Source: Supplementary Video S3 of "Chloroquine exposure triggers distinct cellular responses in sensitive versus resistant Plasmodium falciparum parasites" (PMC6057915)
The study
The authors expose chloroquine-sensitive and chloroquine-resistant strains of the malaria parasite, cultured in human red blood cells, to chloroquine and compare survival, cell structure and the digestive vacuole, the acidic compartment where hemoglobin is broken down.

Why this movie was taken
It is the no-drug control for the chloroquine-sensitive strain 3D7. The parasite, synchronised to the trophozoite stage, was kept in Ringer's solution without drug for 3 h at 37°C. Companion movies show 3D7 with 500 nM chloroquine, and the resistant strain Dd2 with and without it. This is a single transmitted-light view (differential interference contrast, 63x water objective) of live red blood cells, with no fluorescent marker. According to the paper, hemozoin crystals, formed and stored in the digestive vacuole, appear as dark structures in light microscopy. The file has 50 frames; the frame interval and scale are not stated, and no clock or scale bar is visible in the frames supplied.

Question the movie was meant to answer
In an untreated 3D7 parasite, where is the dark material, and does its position or shape change over the recording?

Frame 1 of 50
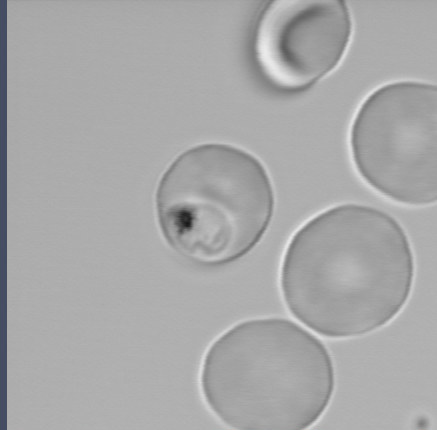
A malaria trophozoite is growing inside one red blood cell, feeding on the host's hemoglobin, while the neighbouring cells look uninfected, with even interiors and no pigment. From other work, the parasite sits in a parasitophorous vacuole and takes up host cytosol by endocytosis. It delivers hemoglobin to its acidic digestive vacuole, where proteases cut globin into peptides, freeing amino acids and making room for growth. The toxic heme left over is crystallised into inert hemozoin. Chloroquine accumulates in this vacuole and blocks crystallisation, so this drug-free 3D7 cell sets the baseline for how the pigment normally sits and behaves.

The parasite has already digested a good deal of hemoglobin, because its hemozoin forms one dense, ragged clump, probably many crystals packed together. The clump lies to one side of the parasite, close to the host membrane, and the rest of the parasite is free of obvious pigment. That fits crystals confined to a single vacuole, although the vacuole's own membrane cannot be told apart here. The parasite's rounded border and a wavy internal contour, of uncertain identity, are visible. The host cell remains round and intact, with much of its cytoplasm still unoccupied, consistent with the trophozoite stage. Whether the crystals move cannot be judged from one frame.

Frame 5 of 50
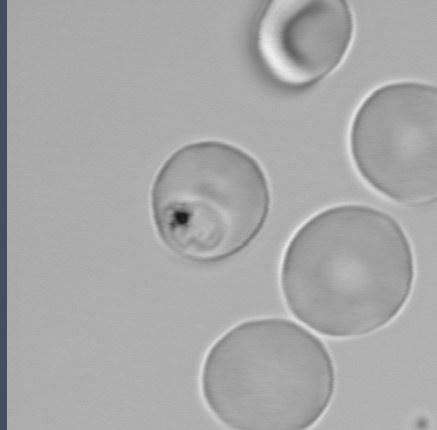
The hemozoin crystals are moving inside the parasite, so the pigment is a loose, mobile collection and not one fixed mass. The clump changes outline at every step: it spreads sideways toward the near host membrane, then gathers into a denser core with a few small pieces beside it. Because this reshaping goes back and forth, it points to crystals turning and shuffling past one another, not to crystal growth or loss. Some of the ragged edge may come from crystals moving while the image was being scanned.

The pigment nevertheless stays in the same part of the parasite, as expected if the digestive vacuole's membrane holds the crystals in fluid. The infected cell drifts slightly and carries parasite and pigment along, while the parasite's border and wavy contour hold their form. In other work, hemozoin tumbles in living parasites and stops when they die. What drives it here, thermal agitation or something dependent on metabolism, cannot be decided from these frames.

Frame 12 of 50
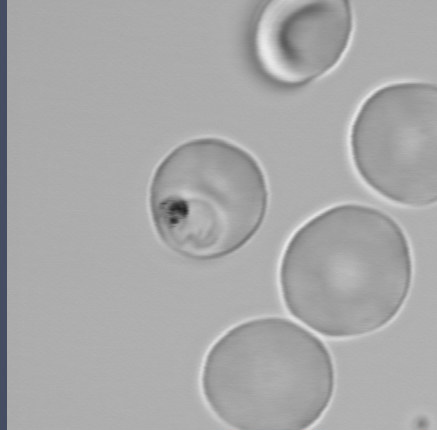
The hemozoin keeps churning, and its wandering now shows how far the crystals can travel. A dense core persists on the side facing the parasite's interior, while smaller crystals fan out toward the host membrane, shift from frame to frame, and by now stand apart as separate specks. The core itself moves by less than its own width, and no pigment enters the rest of the parasite. The crystals therefore seem to share one bounded space larger than the dense core, most likely the digestive vacuole, with the roaming pieces tracing its minimum extent.

The lasting core and looser fringe suggest uneven packing: perhaps some crystals are crowded together or overlap in depth while others have fluid around them. The wider spread is probably rearrangement or tilting into focus, since new crystal would hardly appear and regroup so quickly. The parasite's border, wavy contour and host cell hold their form, so the motion is internal to the pigment compartment and not a reshaping of the whole parasite.

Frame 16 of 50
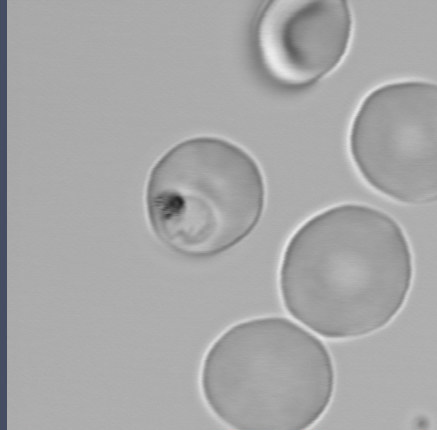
The hemozoin crystals are still moving, but their compartment keeps its place, so the vacuole seems to be a stable container with mobile contents. The separate speck beside the core is lost in the fringe one frame later. The core then broadens, and for the last two frames it looks compact and rounded, with loose crystals still on its host-membrane side. Such reversals fit crystals turning or overlapping in depth better than any net packing or loss. The fringe breaks into fine streaks, probably because crystals shift while a single image is being scanned, so some motion is faster than the frame rate.

A faint grey, rounded zone now surrounds the pigment, which may be the vacuole itself, though defocused crystals could look the same. The infected cell is turning as well as drifting: since the start it has shifted about a tenth of its own width and rotated about 11° in the plane of view, carrying parasite and pigment around together. Relative to the turning cell, the core stays at the same edge of the parasite's clear interior, and no pigment spreads beyond this region. The untreated parasite shows no net relocation of hemozoin so far.

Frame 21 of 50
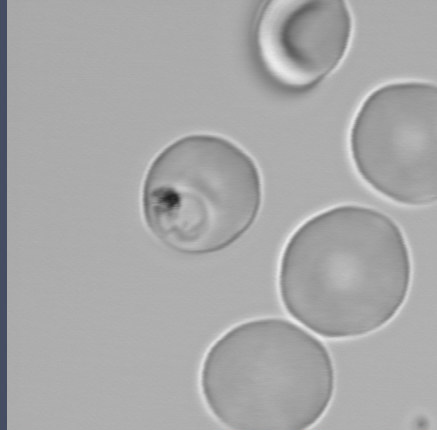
The loose hemozoin crystals are redistributing around a persistent dense core, so they still seem free to move within the digestive vacuole. At first they trail from the core along the parasite's edge. They break into small pieces and streaks, and over the last two frames most lie directly between the core and the host membrane, leaving only faint pigment where they had been. Some now occupy part of the grey zone noted earlier, which modestly supports that zone being vacuole interior, although crystals tilting or changing focus could give the same picture.

The core remains beside the clear part of the parasite, and its displacement mostly follows the host cell, which keeps drifting and has now turned about 16° from its starting orientation. Much of the wavy contour's changed appearance is therefore whole-cell rotation; a smaller loss of contrast remains, perhaps from a tilt out of the image plane or a change in focus. Untreated, the pigment keeps changing its internal arrangement without leaving its region. These shifts alone do not reveal whether crystallisation is continuing.

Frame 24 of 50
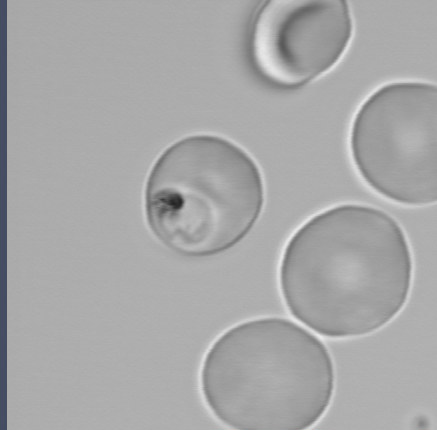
The hemozoin crystals keep shuffling within the same compartment, and they now seem to differ in mobility. The dense core ends the interval as a compact, rounded body with a fairly clean inner edge, while the pigment on its host-membrane side goes from a diffuse patch to a few small dark pieces and then to fine streaks. Core and fringe were captured in the same image, so whole-cell movement cannot explain why only the fringe is streaked. Probably the core's crystals are jammed together or resting against the vacuole wall, while the outer ones tumble more freely in fluid.

The fringe stays within the grey, rounded zone, whose curved limit is clearer in the last two frames. This modestly strengthens its reading as the digestive vacuole, though out-of-focus crystals remain possible. The core's slight shift is mostly the infected cell's drift, and the uninfected neighbours also shift a little, so that drift is probably passive. The parasite's border and clear interior persist, with no pigment escaping into it.

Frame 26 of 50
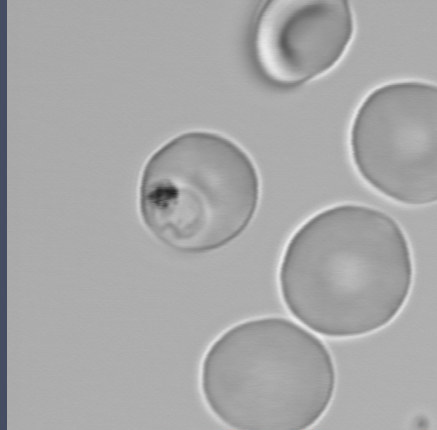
The dense hemozoin core is loosening, so its crystals also appear able to rearrange and are not permanently jammed. The compact, rounded body first becomes blockier as its dark material extends into the fringe. One frame later, it is a lumpy band of dark pieces reaching almost to the host membrane, with small specks on the side toward the wavy contour. This weakens my earlier suggestion of a fixed difference in mobility: the core is probably a temporary crowding or overlap of crystals in depth. The darker fringe more likely reflects crystals spreading, turning or coming into focus than new crystallisation, given how abruptly it appears.

The pigment's inner edge still abuts the clear part of the parasite, and no crystals cross it, consistent with an intact digestive vacuole. The infected cell lurches further, to about a sixth of its own width from where it began, and has turned about 19°, while its neighbours hardly move. It carries parasite and pigment around together, probably as a loosely attached cell rolling passively. The spread of the core is seen relative to the parasite's border, so it is not produced by that drift and in-plane turn alone.

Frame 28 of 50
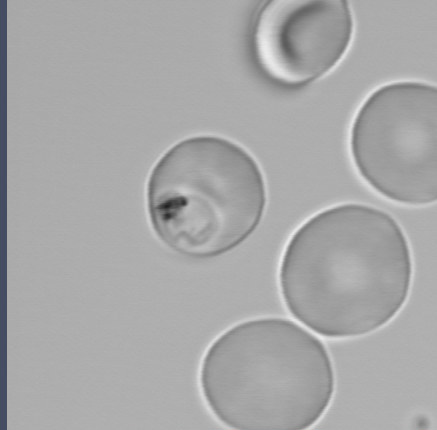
The hemozoin crystals have regrouped again, and the dense core now opens out into separable parts, which supports reading it as temporary crowding and not a fused mass. The lumpy band first frays into ragged streaks pointing toward the wavy contour. One frame later it resolves into an elongated dark body, lying between the host membrane and the parasite's clear interior, with a smaller clump beside it. The elongated body may be several crystals aligned or overlapping, since individual crystals cannot be identified here. The smaller dark area probably reflects crystals turning edge-on, stacking in depth or leaving focus. Hemozoin is very insoluble, so dissolution within a frame or two is unlikely.

The infected cell reverses its drift: within two frames it swings back over nearly half of its earlier displacement and undoes about half of its turn, taking parasite and pigment with it. Such a quick return suits a loosely attached cell rocking passively, and it accounts for most of the pigment's apparent displacement. Relative to the parasite's border and wavy contour, the crystals remain in the same region, still consistent with an intact digestive vacuole.

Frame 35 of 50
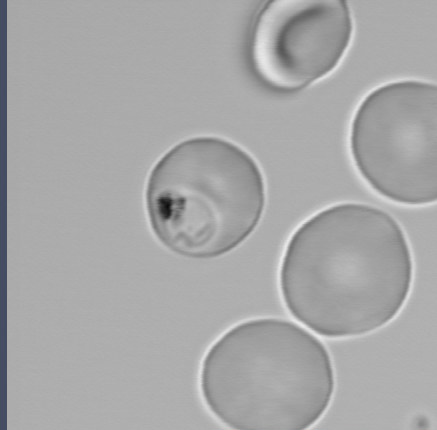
The hemozoin has reversed its arrangement: the dense core, which earlier mostly sat beside the parasite's clear interior, now lies on the host-membrane side, with loose, streaked crystals facing inward. The elongated body first broadens into a wedge, then breaks into a ragged cluster, and the dark mass builds up near the host membrane by the last frame. The infected cell barely drifts over this interval, so the change comes from inside the pigment compartment. Crystals may have migrated one by one, or the loose cluster may have turned as a group; changes in depth could also contribute.

This reversal argues against my earlier idea that the core is held against the vacuole's inner wall. The pigment still occupies the same region, and none enters the clear interior, as expected of an intact digestive vacuole. The wavy contour looks slightly altered, perhaps from flexing or a change in focus, while the parasite's border persists.

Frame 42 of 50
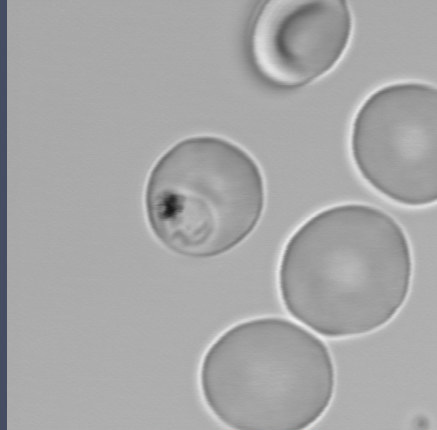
The hemozoin crystals have partly undone the reversed arrangement, so the dense core's extreme position on the host-membrane side was a passing state. At first the inward-facing crystals curve around a small pale gap beside the core, as a closed loop and then an open arc. The gap is probably vacuole fluid between crystals, though a bright optical edge around refractile crystals could look similar. Two frames later the gap is gone and the pigment is one ragged mass. It then frays on both sides and ends as a dense core near the middle of the pigment region, with a faint, streaked fringe toward the host membrane. The core has come about a third of the way back from its outermost position, and does not regain the place hard against the clear interior that it held before it loosened.

The infected cell hardly drifts, so this is again movement within the compartment. Spreading and regrouping in both directions fits confined, random-looking tumbling better than directed transport, but does not reveal its energy source. The crystals stay within the same region and the parasite's border persists, consistent with an intact digestive vacuole in this untreated cell.

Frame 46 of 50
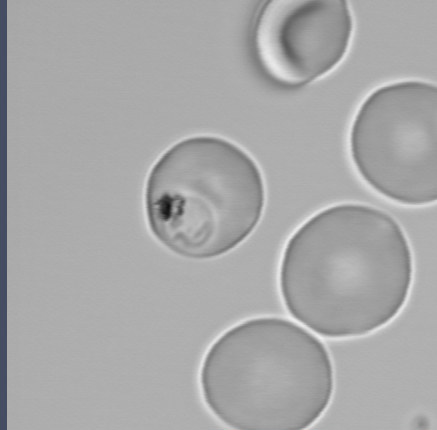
The hemozoin crystals have swung back to the reversed arrangement, with the dense core toward the host membrane and looser crystals facing the parasite's clear interior. For two frames the core stays compact near the middle of the pigment region, with only faint streaks and small pieces outside it. It then opens abruptly into a slanting, lumpy cluster, and one frame later splits into an upright dense body and a curved chain of smaller pieces around a pale gap.

The pigment now resembles the earlier core and loop more closely than it resembles itself one frame before, so some crystals may stay loosely associated and turn as a group, although independent crystals could meet this way by chance. The gap's return makes fluid between crystals somewhat more likely, but a bright optical edge is still possible. The infected cell barely drifts, and its border and wavy contour hold their form. The dense core therefore moves in and out repeatedly within the same region, probably an intact digestive vacuole, without the pigment as a whole relocating.

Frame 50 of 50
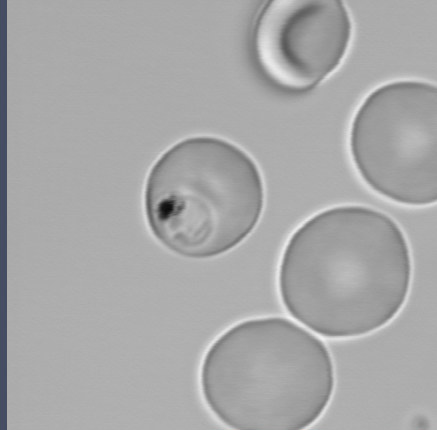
The hemozoin crystals draw together and begin to loosen again, so the untreated parasite ends the movie with its pigment still mobile and still confined. The curved chain closes onto the dense body within one frame, leaving a blocky mass with a small inward prong. The pigment then rounds up, stretches into a solid slanting wedge, and ends as a dense core with loose pieces facing the parasite's interior. The chain's quick loss suggests that any group of crystals turning together is only loosely associated.

The core starts and ends on the host-membrane side, but eases inward while it rounds up and stretches, so this arrangement is still shifting. The wavy contour becomes fainter and more broken, probably through a change in focus or tilt, since it has lost and regained contrast before; the parasite's border persists.

Overall, this 3D7 cell keeps its hemozoin in one region, probably an intact digestive vacuole, while its shape changes continually. Within that region the densest pigment has on average lain nearer the host membrane since the early core loosened around frame 25, by about a twentieth of the host cell's width; crystals settling differently, or a tilt or focus change, could explain that. The movie cannot show whether crystallisation continues or what powers the motion.

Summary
In other work, a trophozoite digests host hemoglobin in its acidic vacuole and crystallises the leftover heme into inert hemozoin. This drug-free 3D7 parasite begins with its pigment in one dense clump beside the host membrane (frame 1). The crystals then keep rearranging. From about frame 6 to frame 24 a compact core faces the parasite's interior, with loose, streaked crystals toward the host membrane. By frame 26 the core has loosened into a lumpy band, and by frame 35 the dense mass lies on the host-membrane side. That arrangement is partly undone by frame 42, returns by frame 46 and, after easing inward a little, is present again in frame 50. Throughout, pigment stays in one part of the parasite and none enters the clear interior, probably because an intact vacuole membrane encloses it. The parasite's border persists and the host cell stays round. The infected cell drifts and turns, reaching about a sixth of its own width and 19° by frame 26; it swings roughly halfway back by frame 28 and then stays nearly still, carrying everything along. Only frame numbers can be given, because the frame interval is unknown.

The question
The movie answers this clearly for position and shape in this one cell, but only partly for the compartment. The dark material is at one edge of the parasite, near the host membrane, in every frame. Its region does not change relative to the parasite; most displacement between frames 1, 26 and 50 is whole-cell drift and rotation. Within the region, the densest part lies on average about a twentieth of the host cell's width nearer the host membrane after frame 25 than in frames 6 to 24. Its outline changes continually: ragged in frame 1, core with fringe in frame 16, lumpy in frame 26, reversed in frames 35 and 50. Calling the region the digestive vacuole is inference, since its membrane is not labelled. This control alone shows no drug effect. In the companion recording of one chloroquine-treated 3D7 cell, several small dark dots lie in the parasite away from the main pigment; no comparably dark dots appear here. Without a known interval the movie cannot be mapped onto the 3 h.

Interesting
1. The dense core moves in and out (outward from frame 24 to 35, partly back by 42, outward again by 46), and a similar loop of crystals reappears: frame 46 resembles frames 35 to 37 more than it resembles frame 45. Loosely associated crystals may turn together, driven thermally or by metabolism. I am sure of the movement and the resemblance, but unsure of grouping and cause. Faster three-dimensional imaging with crystal tracking, before and after ATP depletion, would test both.

2. A wavy contour lies across the parasite from the pigment. It loses contrast while the cell drifts and turns, regains it by about frame 45, and fades again by frame 50. It could be a membrane fold, an uptake invagination or the edge of an internal cavity. I am confident it is there but not of its identity; tilt or focus change may explain the fading. Membrane dyes, focal stacks and correlative electron microscopy would identify it.

3. The infected cell drifts, turns and swings partly back, while its in-focus neighbours shift much less. It may adhere less firmly, or local flow may explain this. Confidence in the cause is low with one infected cell. Tracking many infected and uninfected cells under controlled flow would test it.

